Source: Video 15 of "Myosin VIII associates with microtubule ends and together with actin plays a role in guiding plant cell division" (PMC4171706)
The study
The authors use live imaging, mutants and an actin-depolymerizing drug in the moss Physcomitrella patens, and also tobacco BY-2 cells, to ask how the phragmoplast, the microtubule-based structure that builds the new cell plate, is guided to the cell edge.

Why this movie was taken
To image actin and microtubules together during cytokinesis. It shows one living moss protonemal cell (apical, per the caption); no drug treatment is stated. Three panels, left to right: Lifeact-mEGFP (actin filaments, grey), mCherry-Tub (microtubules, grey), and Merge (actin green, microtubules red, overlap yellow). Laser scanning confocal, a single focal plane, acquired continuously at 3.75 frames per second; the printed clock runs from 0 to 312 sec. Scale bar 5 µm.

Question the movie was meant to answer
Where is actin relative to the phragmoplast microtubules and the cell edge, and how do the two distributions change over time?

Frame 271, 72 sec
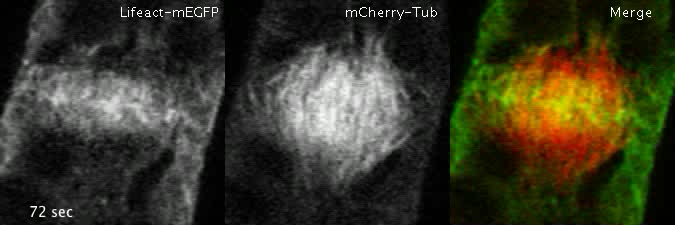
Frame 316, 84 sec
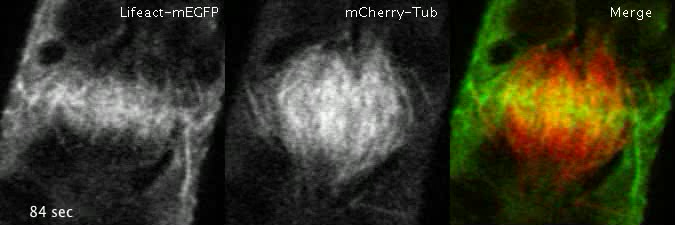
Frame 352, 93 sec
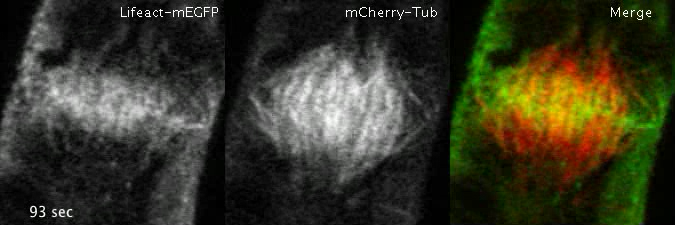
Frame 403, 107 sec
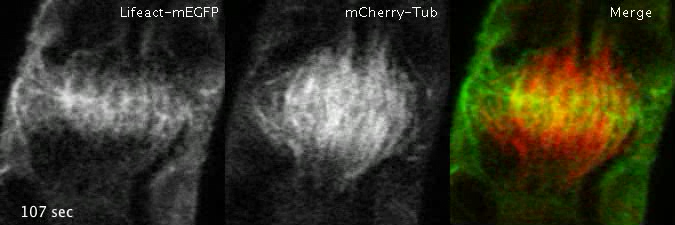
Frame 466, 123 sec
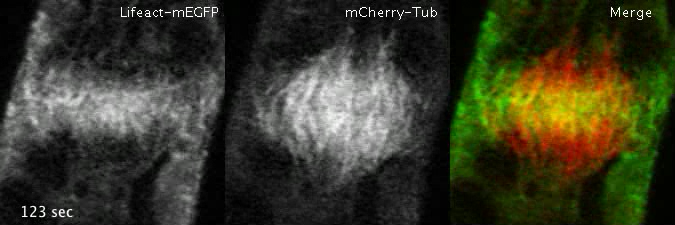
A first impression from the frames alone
Outlying microtubule arcs form a fringe separated from the dense core, instead of the core edge creeping outward. Frames: bowed arcs repeatedly appear near the left wall with a tubulin-poor strip between them and a sharp dense edge (about 72-84, 107, 204-210, 256 and 304-312 sec). The strip sometimes fills and then reopens, while the core edge barely moves. The arcs copy the curve of the barrel and several seem to cross the midplane level. Inference: two populations may exist, a stable core and a sparse fringe nucleated at a distance or joined to the core out of plane, so widening would depend on capturing fringe arcs rather than adding microtubules at the edge. Established: branching nucleation and antiparallel bundling operate in plant phragmoplasts, but isolated arcs outside the edge need a source.

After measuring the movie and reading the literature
Peripheral microtubule arcs flank the moss phragmoplast
In one dividing moss cell, loose curved microtubules bow out beyond the dense core of the structure that builds the new wall; many look joined to it at one end, and the source paper already describes such peripheral microtubules.

What could decide this finding is missing: there is no z-stack, nucleation marker or end marker, and the attachment measure has no null. The test of absorption came out negative, with 0 of 50 left-flank tracks ending within 5 px of the core edge.

The dividing moss cell does have loose, curved microtubules beyond the dense left edge of its phragmoplast. In 8 of 8 midplane samples the arc is brighter than the strip inside it, from 91 against 77 at 72 s to 133 against 72 at 95 s, with an SD of the mean of 2-2.5. The strip is not an organelle: actin signal fills it at 86-161, while the dark body below reads 12-18.

Two parts of the description need narrowing. 'Separated from the core' is mainly true at the midplane. The brightest route from arc to core beats the straight one at 6 of 7 times; at 84 s they are equal, and at 256 s the link falls to 0.72 of the arc. Averaged images show arcs leaving the upper and lower shoulders and converging in a V around a dark pocket. The stalled edge is also one-sided: the left hardly advances, while the right moves about 1 µm at one threshold and 0.5-0.8 µm at another, with the wall itself shifting up to 5 px.

Capture is not shown here. Thirty of 50 left tracks drift inward and 20 outward, and shuffled frames still give 14 long tracks because the pattern is static. The clearest inward case moves 3.3 µm/min from 280 to 309 s.

By eye, 3 of 5 other movies opened show similar outer microtubules; strip and attachment were not tested there.

The source paper already reports them: peripheral microtubules start at the phragmoplast edge, are at first unattached to the midzone, and are quickly incorporated when actin is present, with 20% left after 20 s in control cells against 89% with latrunculin B. Figure 9C marks them with arrowheads, Figure 8 shows their incorporation and Figure 10 builds the guidance model on it. The capture idea is therefore the authors' own. Nucleation at a distance is untested rather than excluded; augmin and gamma-tubulin are a known source of phragmoplast microtubules. Unzipped leading edges are also known in an Arabidopsis aurora mutant.

What is left is small: a dark midplane pocket, peak positions lasting about 50-60 s, and uneven flanks, in one cell. I rate this as a feature already in the source paper.

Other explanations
1. Core edge curving out of the focal plane, so arcs are sections of the barrel's outer shell: about 17%, and can coexist with the best explanation. For: one plane in a round cell; arcs follow the barrel curve. Against: arcs converge in a V and some drift separately. Needs z-stacks; cannot be run here.

2. Separate fringe nucleated away from the core (the reader's inference): about 10%. For: link only 0.72 at 256 s; short segments near the wall at 72-84 s; 0 of 50 tracks reach the edge. Against: in-plane bridge at 6 of 7 times. Needs a nucleation marker; cannot be run here.

3. Strip is a vacuole or organelle: about 2%. Against: strip Lifeact 86-161 in 8 of 8 samples, against 12-18 in the dark organelle below; strip tubulin 53-79 against 13-22.

4. Noise, compression or drift: about 1%. Against: contrast many times the SD of the mean, weakest at 72 s; pattern persists over many frames. Walls do shift by up to 5 px, about the size of the left edge's change.

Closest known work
Nearest: PMC4171706 (source, opened): same arcs, same kind of recording, same capture idea. Differs: it says they start at the edge, not at a distance. Left as new: only the strip, its persistence and the uneven flanks, in one cell.

PMC11074315 (opened at passages): Arabidopsis aur1 aur2 phragmoplasts have disengaged or unzipped leading-edge microtubules, which the authors link to missing MAP65-3 bridging. Same: outer microtubules not joined at the midzone. Differs: mutant, mature phragmoplast, flowering plant.

PMC5371999 (review, opened at passages): some phragmoplast microtubules are made in an augmin- and gamma-tubulin-dependent way, and without augmin moss phragmoplasts disappear before reaching the cortex. A known source; does not describe the fringe in the passages read.

Murata et al. 2013, Nat Commun, is cited by both but did not come up in the search and was not read. PMC10118269 is not in the open collection.

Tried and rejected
A detector for any peak left of the edge fired in 100% of midplane samples, including the first frames, so its fractions are not used. Shuffled tracking gave 0, 5, 8, 1 and 0 long left tracks from top to bottom against 6, 9, 14, 14 and 7 real ones, and 0 against 28 on the right; it fails as a control for the left midplane. Inward drift as evidence for capture was dropped (30 of 50). A vacuole as the strip was rejected with the actin channel. Correction: an earlier draft said 37 left tracks; the count is 50. Eight of ten searches were used.

